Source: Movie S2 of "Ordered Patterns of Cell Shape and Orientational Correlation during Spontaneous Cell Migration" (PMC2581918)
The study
The authors film single Dictyostelium discoideum cells crawling with no chemoattractant or nutrient present, in two developmental states (vegetative, and starved for 6 to 7 h). They follow the cell outline over time, measured as the distance from the centroid to the edge in every direction, and compare wild-type cells with cells in which PTEN or PI3-kinase is lost or inhibited.

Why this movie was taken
It is one of the example recordings of untreated wild-type (AX-2) cells, here a vegetative cell, on an agar surface in phosphate buffer at room temperature. It is a single phase-contrast panel taken with a 20x objective; there is no fluorescent marker, and grey levels are not a protein signal. The paper states 1 image per second for 500 to 600 s for such recordings; the file has 600 frames. No clock or scale bar is visible in the frames shown.

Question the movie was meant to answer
How does the outline of an unstimulated vegetative cell change over time, and is there any regularity in where and when it extends and retracts?

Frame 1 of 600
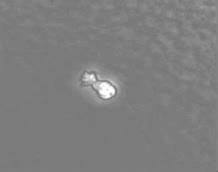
A single vegetative Dictyostelium amoeba is crawling, or about to crawl, on agar with no food or chemoattractant, so any polarity it shows must arise from within. From other work, such cells move by polymerising branched actin through Arp2/3 under the membrane to push out pseudopods, while myosin II contracts the cortex at the sides and rear; PI3-kinase makes PIP3, which is enriched at protruding regions, and PTEN removes it elsewhere. None of these molecules is visible here, since phase contrast gives only the outline and bulk of the cell. The experiment asks whether the outline, left to this internal machinery, extends and retracts at random or in a recurring pattern.

At this moment the cell is elongated and strongly uneven: most of its cytoplasm sits in a smooth, rounded body, joined by a narrow neck to a smaller, thinner lobe with several pointed corners. The smooth contour suggests a cortex under tension, and the points suggest local protrusions or places where the membrane is still held to the agar. The lobe could therefore be a spreading front or a tail being peeled off; one frame cannot decide. The small dark spot in the body is possibly a vacuole, perhaps the contractile vacuole.

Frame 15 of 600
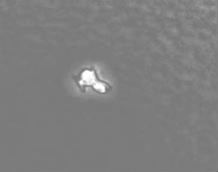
The cell is emptying its rounded body through the neck into the lobe, which settles the earlier question: the lobe is the front, not a tail. The body shrinks and its far edge draws inward, while the lobe changes from thin and mottled to thick and rounded, most clearly in the later part of the interval. By now the front holds more of the cytoplasm than the rear. Myosin II contraction of the rear cortex probably squeezes cytoplasm forward, although pull from an adherent front could contribute; the outline alone cannot separate them.

The front also spreads a thin, sharp-cornered sheet ahead of the bulk, wide across the direction of travel. Its thinness suggests an organelle-poor, actin-filled pseudopod, probably built by Arp2/3. Extension and rear retraction therefore overlap along one axis, with the neck still persisting between them. The spot in the body is no longer distinct, and the rear tip has become a thin rim, probably as cytoplasm left it.

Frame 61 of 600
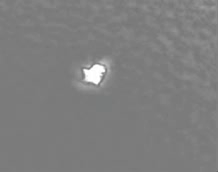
The cell finishes pulling in its rear and then loses its single front, so it reorganises almost on the spot instead of crawling on. Retraction is fast: by the first third of the interval the neck and old body have been drawn into a compact, probably thicker cell, leaving briefly only a thin tag, likely membrane still held to the agar. This supports the lobe as the earlier front, but its thin sheet then shrinks rather than advancing.

The cell next elongates roughly across its old axis, pushing out a broad, straight-edged protrusion from one flank. Cortical actin assembly has probably shifted there, perhaps as the old front lost its activity. Later, small points appear on the former front side, and by now two corners project there, so extension is again spread around the edge.

A notch opens on the former rear side and has largely filled by now. It may be a gap between two bulges or a macropinocytic cup, common in vegetative AX-2 cells; uptake is not shown.

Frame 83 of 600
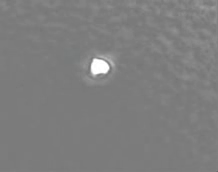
The cell withdraws most of its protrusions and becomes compact, but it does not stop: its bulk moves about half a body width toward the full, rounded flank. The two corners on the former front side blunt first, which supports the idea that the old front has lost its activity, while the leading flank keeps gaining ground. Cortical myosin II probably draws the withdrawing edges in as local actin assembly declines, though weaker adhesion could also let them recoil.

A thin margin appears beside the withdrawing side around mid-interval. By now it has shifted along the outline to the neighbouring side, where it lies under an indented edge. Membrane merely held to the agar should stay where it was left, so this shift favours a thin, moving sheet, although successive attachments cannot be excluded.

The compact footprint is smaller by nearly a fifth and smoother, suggesting a taller, less spread cell, with one blunt corner remaining. The last traces of the rear-side notch disappear without a visible vacuole, so macropinocytosis remains unsupported.

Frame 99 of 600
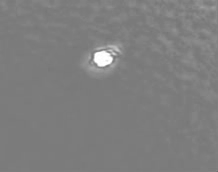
The cell starts protruding strongly again, and its active edge travels around the outline instead of reopening at a fixed site. The thin margin under the indented edge first occupies one side. It then appears at the neighbouring side, and by now lies a third of the way round or slightly more as a thin, ridged sheet, while the edge it left fills and rounds up. The ridges suggest a ruffling, actin-rich protrusion. The movement is counterclockwise in this view, the same sense as the margin's smaller shift during the last interval.

One explanation is an actin-assembly wave moving along the cortex, perhaps accompanied by PIP3, which forms travelling waves in other Dictyostelium work, though mostly in drug-treated cells (PMC10933043). Separate pseudopods firing in sequence could look similar. The bulk also shifts by about half a body width, broadly toward the new sheet, so displacement continues as the extending edge moves. Small thin points on the opposite side are possibly trailing attachments. One partial circuit only hints at regular rotation.

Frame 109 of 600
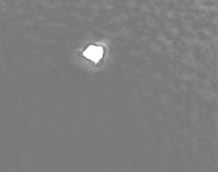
The cell abandons its newest front and turns sharply, moving its bulk about half a body width along a path roughly at right angles to its previous one. Cytoplasm first fills the ridged sheet, turning it into a thick pointed corner and confirming it as a real protrusion. By mid-interval that corner blunts and the body rounds up as it starts to back away. Actin assembly there has probably declined, letting cortical myosin II draw the edge in; the bright rim still following it may be only phase halo.

Away from the sheet, the small thin points enlarge while the first front is still extended, and the body then moves over or into some of them. They now look more like the start of a competing protrusion than the trailing attachments I suggested. By now the cell tapers toward its new direction, with thin spikes ahead, possibly filopodia or ruffle edges. A second tip has thickened on the flank, either a pseudopod or a tethered corner.

The new direction lies well over a right angle from the sheet. The main zone gaining ground passes from the sheet's side to the new front in the same counterclockwise sense as before, which fits continued rotation of activity. A jump to a separate site is also possible, because the distant points were active before the sheet collapsed.

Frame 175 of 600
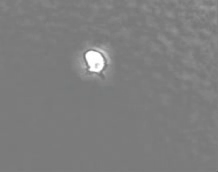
The cell drops its pointed front and turns by somewhat more than a right angle, making the thickened flank tip its new leading side. The old tip persists briefly, then rounds up rapidly, probably as actin assembly stops and cortical tension draws it in. The flank tip was therefore probably a pseudopod, not a tethered corner. The bulk then moves more slowly toward it, by about a third of a body length, while the opposite end stays smooth and rounded.

A second lobe forms beside that tip. The notch between them narrows and closes, leaving a dark spot that is first at the edge and then deeper inside the cell. This is the best evidence so far for macropinocytosis, with actin-supported cup lips sealing around fluid; a closed fold or a contractile vacuole remains possible without a fluid marker.

By now thin projections extend from the new front, possibly filopodia or early ruffles. This turn is again counterclockwise, like the travelling sheet and the turn before it. The leading side is therefore moving around the cell in one sense, not alternating between opposite ends.

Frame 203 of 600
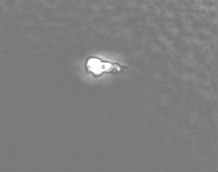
The cell turns again, building a new pseudopod on the flank roughly a right angle from its last front. A thin projection appears there early, while the old front still bears its own, so two sites briefly compete. Cytoplasm soon fills the new projection from its base, and it lengthens to nearly a body width with a thin tip still leading. Actin assembly probably opens the path, with cortical pressure pushing cytoplasm in behind. The smooth rear edge draws inward over the same period, but the bulk has advanced only slightly.

The old front loses out gradually: its projection thins to a spike and disappears, leaving a blunt bulge. It was therefore probably a filopodium or retraction fibre by the end. The new tip curls around a small dark gap, possibly a ruffle or forming cup.

The internal spot fades briefly, then is distinct again near the pseudopod base. That weakens my macropinosome reading, since a contractile vacuole could empty and refill, although a focus change is possible. The turn is again counterclockwise, so the leading side has now moved most of the way around the cell since it first became compact. The steps differ in size and speed, so this is an ordered sequence of fronts, not a steady rotation.

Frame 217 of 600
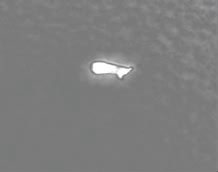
The cell commits to its newest pseudopod and turns it into the true front. Cytoplasm fills the pseudopod, the old front's blunt bulge flattens, and the neck widens until the whole cell is a tapered column along the new axis. The tip gains most ground mid-interval, then nearly stalls, while the smooth rear draws in mainly during the second half. Extension therefore leads retraction here, probably because actin assembly advances the front before myosin II contraction brings up the rear.

The front advances in steps: a thin projection fills, another forms ahead, and that fills too. It also splits. A side spike appears on the flank facing the former front and thickens into a second tip, suggesting a new actin site beside the existing one rather than a retraction fibre.

The gap at the curled tip closes early and dark spots then lie within the pseudopod, fading later. This could be cup closure, a fold filling in, or the earlier vacuole moving or emptying; uptake remains unproven.

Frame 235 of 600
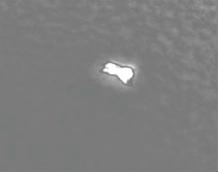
The cell resolves its split front by merging the two tips and turning toward the side one. Early in the interval, cytoplasm fills the gap between them, leaving a broad front and no internal spot, so this gap was not visibly closed as a cup. The original tip then blunts and leaves only a brief small spike, while the side tip thickens and keeps a thin, probably actin-rich margin ahead of it. That confirms the side spike as a pseudopod and supports a turn by choosing between neighbouring actin sites, rather than by building a front from scratch.

The rear draws in mainly in the second half, again after the front has filled, and a waist separates a shrinking rear from a front holding more cytoplasm. A dark spot appears at the rear edge and soon disappears, possibly a contractile vacuole discharging, though a surface fold is possible. The smooth rear then becomes notched and pointed, probably because contraction pulls against remaining attachments; a new rear protrusion is not excluded.

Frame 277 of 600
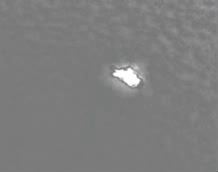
The cell keeps its direction, moving about a third of a body length along its long axis, so this front persists instead of giving way to another large turn. The rear draws in quickly first and the waist fills. Retraction then pauses around mid-interval, and late on it resumes as the front spreads and gains ground. With the front-led advance before it, this suggests that extension and contraction can lead in turn or run together, though one exchange shows no period.

The side tip did not take over as I implied: it rounds early, leaving only a small point that stays nearly still on the agar as the body advances past, then is absorbed. That fits an attachment or a stalled pseudopod.

A thin spike appears ahead, possibly a filopodium or ruffle edge. Fine ridges later join it along the neighbouring flank, probably an actin-rich sheet, which cytoplasm has only partly filled by now. The rear narrows to a thin, pointed rim, as expected if contraction empties it while some membrane remains attached.

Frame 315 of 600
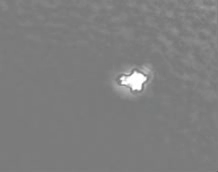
The cell's single long-axis front breaks up into several competing sites, so its column shape gives way to a four-cornered outline. The front end first sends out a thin spike, longest in the first half, that cytoplasm never fills and that is gone late on, so it was probably a filopodium. A bulge then grows on the previously straight flank, while a spike on the ridged flank appears, fades and returns before partly thickening into a corner. Actin assembly has probably spread around the front half instead of staying at one tip.

The leading edge flattens briefly, then gains most ground at the end, bulging toward the ridged flank as fine ridges persist just beyond. This supports that flank as an active, probably ruffling sheet and turns the cell slightly toward it.

The rear draws in gradually, then stalls before this last advance, becoming narrow and mottled, probably thinned as cytoplasm leaves. Rear retraction again precedes front gain, but the varying directions still show no fixed rhythm.

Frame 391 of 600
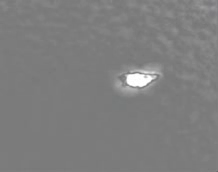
The cell first resolves its competing corners into one front on the ridged flank, then stalls and begins protruding from its rear. In the first third, the flank corners are absorbed, the front advances toward the ridges and the cell becomes a column again, supporting that flank as an active sheet. The narrow rear first refills with cytoplasm, so its thinning was not simply one-way emptying, then draws in and rounds up.

The front hardly advances afterward and tapers. Late on, thin projections emerge from the smooth rear and become a forked, uneven sheet beyond its earlier edge. This outward growth favours new actin assembly over membrane left behind by retraction. Cytoplasm has not filled it and the bulk has barely moved, so this is a possible reversal, not a completed one.

Gaps at the curled front are followed by a dark spot inside the tip that persists but shrinks, probably a macropinosome, although a contractile vacuole remains possible.

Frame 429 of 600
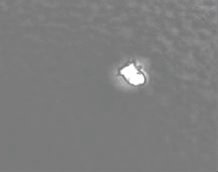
The cell completes the reversal, but obliquely: its new front forms between the old rear and the neighbouring flank. The forked rear sheet fills only partly at first, while small projections rise on that flank. By mid-interval these join the rear spike in one ruffled margin, so actin assembly has probably spread sideways along the cortex; separate neighbouring sites merging would look similar.

Cytoplasm then fills this margin unevenly, leaving small dark patches that are gone by now, more likely unfilled folds than vacuoles. The old front holds its point early, then blunts and rounds into a smooth rear, probably as its actin declines and myosin II contraction takes over. Extension therefore began before the old front collapsed, which suggests competition between the ends.

The new front is broad and two-cornered, with a curled projection beside a notch on the flank, possibly a forming cup. The earlier tip spot fades early and cannot be followed reliably, weakening the macropinosome reading. The active margin moves clockwise, from the old rear onto the flank, so the sense is now opposite to the earlier counterclockwise turns. Activity can evidently travel round the cortex either way.

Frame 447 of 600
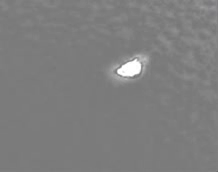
The cell pulls in its rear and advances with the whole broad front, without settling which of its two corners will lead. The smooth rear shortens fastest through the middle of the interval, while the bulk moves about a quarter of a body length in a direction between the corners. The corner farther from the curled projection lengthens modestly into a tapered tip, so the long axis swings by well over half a right angle although the cell is not travelling along it. Retraction accounts for most of this shape change, probably through myosin II contraction, with cytoplasm redistributed into the front.

The curled projection survives at the opposite end of the new long axis. Its flank notch fills early; it then becomes a thin loop and finally a spike, partly filled by cytoplasm. No lasting vacuole appears there, so a ruffle or fold is now likelier than the cup I suggested.

Several dark spots appear as the cell compacts, then mostly fade, possibly vacuoles or surface folds. With projections at both ends, the cell remains only weakly committed to one front.

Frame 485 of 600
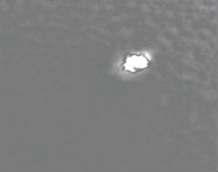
The cell gives up the tapered tip and commits to the opposite, curled end, so the long axis largely stays while the cell begins to travel along it. The curled projection quickly expands into a looped, ridged sheet with short spikes, which strengthens the ruffle reading. The tapered tip lengthens slightly over the same period, so both ends compete briefly before the tip becomes the rear.

Cytoplasm fills the sheet's base by mid-interval, and the bulk then advances, ending about a third of a body length away. The tip draws in over the same second half, so front advance and rear retraction run together here, as expected if actin assembly and myosin II contraction are coupled. The bright arc ahead may be a remaining thin sheet or only phase halo. The leading side has moved further clockwise, from the old rear across the flank to this end, or something over a third of the outline since the rear sheet began to fill.

By now the old tip is blunt and jagged, with a notch on the neighbouring flank. These are probably cortical folding and membrane attachments during retraction, though new protrusion or a cup is possible.

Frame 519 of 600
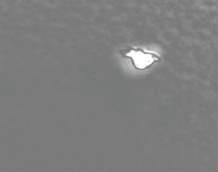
The cell finishes withdrawing its old rear, then divides its protrusive activity between two sites, so its latest turn does not settle into one front. The jagged old tip persists at first, is drawn in by mid-interval and leaves a smooth, concave flank, supporting retraction there. Myosin II tension probably shapes this flank and the rounded bulge beside it.

Cytoplasm fills a corner beside the old rear while thin projections form ahead of it, making it a tapered pseudopod by now. At the leading end, ridges and small spots appear beyond the edge, then a second tip sharpens there. This favours a thin, actin-rich sheet as at least part of the earlier arc, though the bright line remaining could be halo. The bulk shifts only about a quarter of a body length.

The flank notch deepens into a slit beside an internal spot, then fills. A later spot near the bulge also fades; cup closure, folding or contractile-vacuole activity cannot be separated. Two nearly opposed tips suggest renewed competition. The new site arises almost opposite the old one instead of next to it, so it interrupts the clockwise travel of the last intervals.

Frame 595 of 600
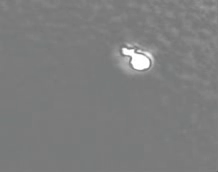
The cell settles the contest between its two tips in favour of the pseudopod beside the old rear, but only after trying a third site. The opposite tip rounds up first and stays withdrawn, while the surviving pseudopod lengthens briefly, then shortens and swings toward the adjoining flank. Meanwhile a thin, beaded sheet spreads from the rounded bulge along the concave flank, peaking mid-interval. Actin assembly has probably restarted where the rear had just been withdrawn. Cytoplasm then fills part of this sheet and the rest draws in, leaving a smooth body.

The pseudopod persists as a rounded knob on a narrow neck, possibly swollen by pressure from the contracting cortex. Late on it lengthens, and fine projections appear along one side, so it is more likely a new front than a remnant. The bulk has barely followed.

The cell now has a necked shape like its first. In between, its leading side went nearly once round the cell counterclockwise and later over a third of the way round clockwise, with straight runs, splits and jumps to distant sites interrupting. There was order in where extension moved, but in this single recording neither the sense nor the speed was fixed.

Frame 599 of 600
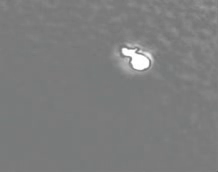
The cell barely changes in these last few frames: its rounded body and the tip of its pseudopod stay in place, so the last front is still not pulling the bulk along. The one small change is on the pseudopod's flank near its base, where cytoplasm fills slightly further toward a short hooked projection, making that corner clearer and the neck a little thicker. This is probably continued local actin assembly with cytoplasm pressed in behind it, as in earlier pseudopods, but the shift is close to the limit of what can be resolved and could also be a slight relaxation of the cortex around the neck.

The recording therefore ends with a possible turn or split of the front left undecided. So short an interval adds nothing about rhythm and leaves the earlier reading unchanged: extension recurs at shifting sites that often follow one another around the outline, but not at a constant pace or in one constant sense.

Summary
With no external cue, this vegetative cell kept generating and abandoning its own fronts. From other work, Arp2/3-driven actin assembly extends such fronts and myosin II retracts the rest; phase contrast shows only the outline and bulk. The cell first emptied its rounded body through a neck into its front (frames 1–15), then pulled in and lost that front, becoming compact while drifting toward one flank (to about 83). A thin, ruffled edge then travelled around the outline (to 99), and the leading side kept turning the same way through successive fronts (109, 175, 203). Its longest directed run followed (about 203–300), with a front that split and merged. Competing sites appeared by 315, and the front turned slightly further before stalling. New extension at the rear became an oblique reversal (391–429) and swept on, in the opposite rotational sense, to the far end by 485. A nearly opposed site then took over (519), and the cell ended with a rounded body and a necked pseudopod the bulk had barely followed (599). Between the first and last frames the bulk moved only about one elongated body length, along a path roughly four times as long.

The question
The movie shows partial order, mainly in where the cell extends. From about 61 to 210 the direction of travel turned counterclockwise by roughly 290°, and the edge gaining ground advanced by about 100° per 40 frames. The direction then stayed nearly constant until about 300. From about 390 to 480 the active edge moved clockwise, by over a third of the outline. This resembles rotation of the extending side, with pauses, a change of sense and jumps to distant sites (391, 519). The sister wild-type vegetative movies are labelled elongating and oscillating. The first holds a slowly drifting axis and the second switches to nearly perpendicular axes, so this cell behaves differently from both. When it extends is less regular. After frame 200 it was most elongated near 216, 347 and 459, and its outline correlates with itself at about 0.5 after some 120 frames. A PTEN-null cell labelled random reaches 0.3 at that lag and nearly 0.5 later, and its direction also drifts slowly, so a period is only suggested and one circuit does not prove a rotation programme. Either end can lead: the front by 217, the rear early on the way to 277, and both together by 485. Many cells and a known frame rate are needed.

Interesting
First, successive fronts often arose next to the last in a consistent rotational sense (61–210, then the opposite sense 390–480). This could reflect an excitable wave of Ras, PIP3 and actin moving along the cortex. Travelling waves of this kind are known in Dictyostelium, although in latrunculin-treated cells they are seldom seen without caffeine (PMC10933043). Fronts starting beside one another in sequence could look the same. I am fairly sure of the order, but not the cause. Imaging a Ras-GTP or PIP3 sensor with an actin reporter during such turns would test it.

Second, thin sheets or spikes commonly preceded cytoplasm, which filled some and left others to disappear (203, 217, 315). In other work, de novo pseudopods often start slender and widen as they take in the cell body (PMC2668753). Filling may mark commitment to a front, with pressure helping. I am moderately sure of the pattern. Tracking each projection's fate in wild-type and myosin II-null cells would test the role of contraction.

Third, dark spots sometimes followed closing notches or gaps (175, 391), but others faded or reappeared (203, 235). They could be macropinosomes, contractile vacuoles or folds; I am unsure. Fluorescent dextran with a contractile-vacuole marker such as dajumin-GFP would separate them.

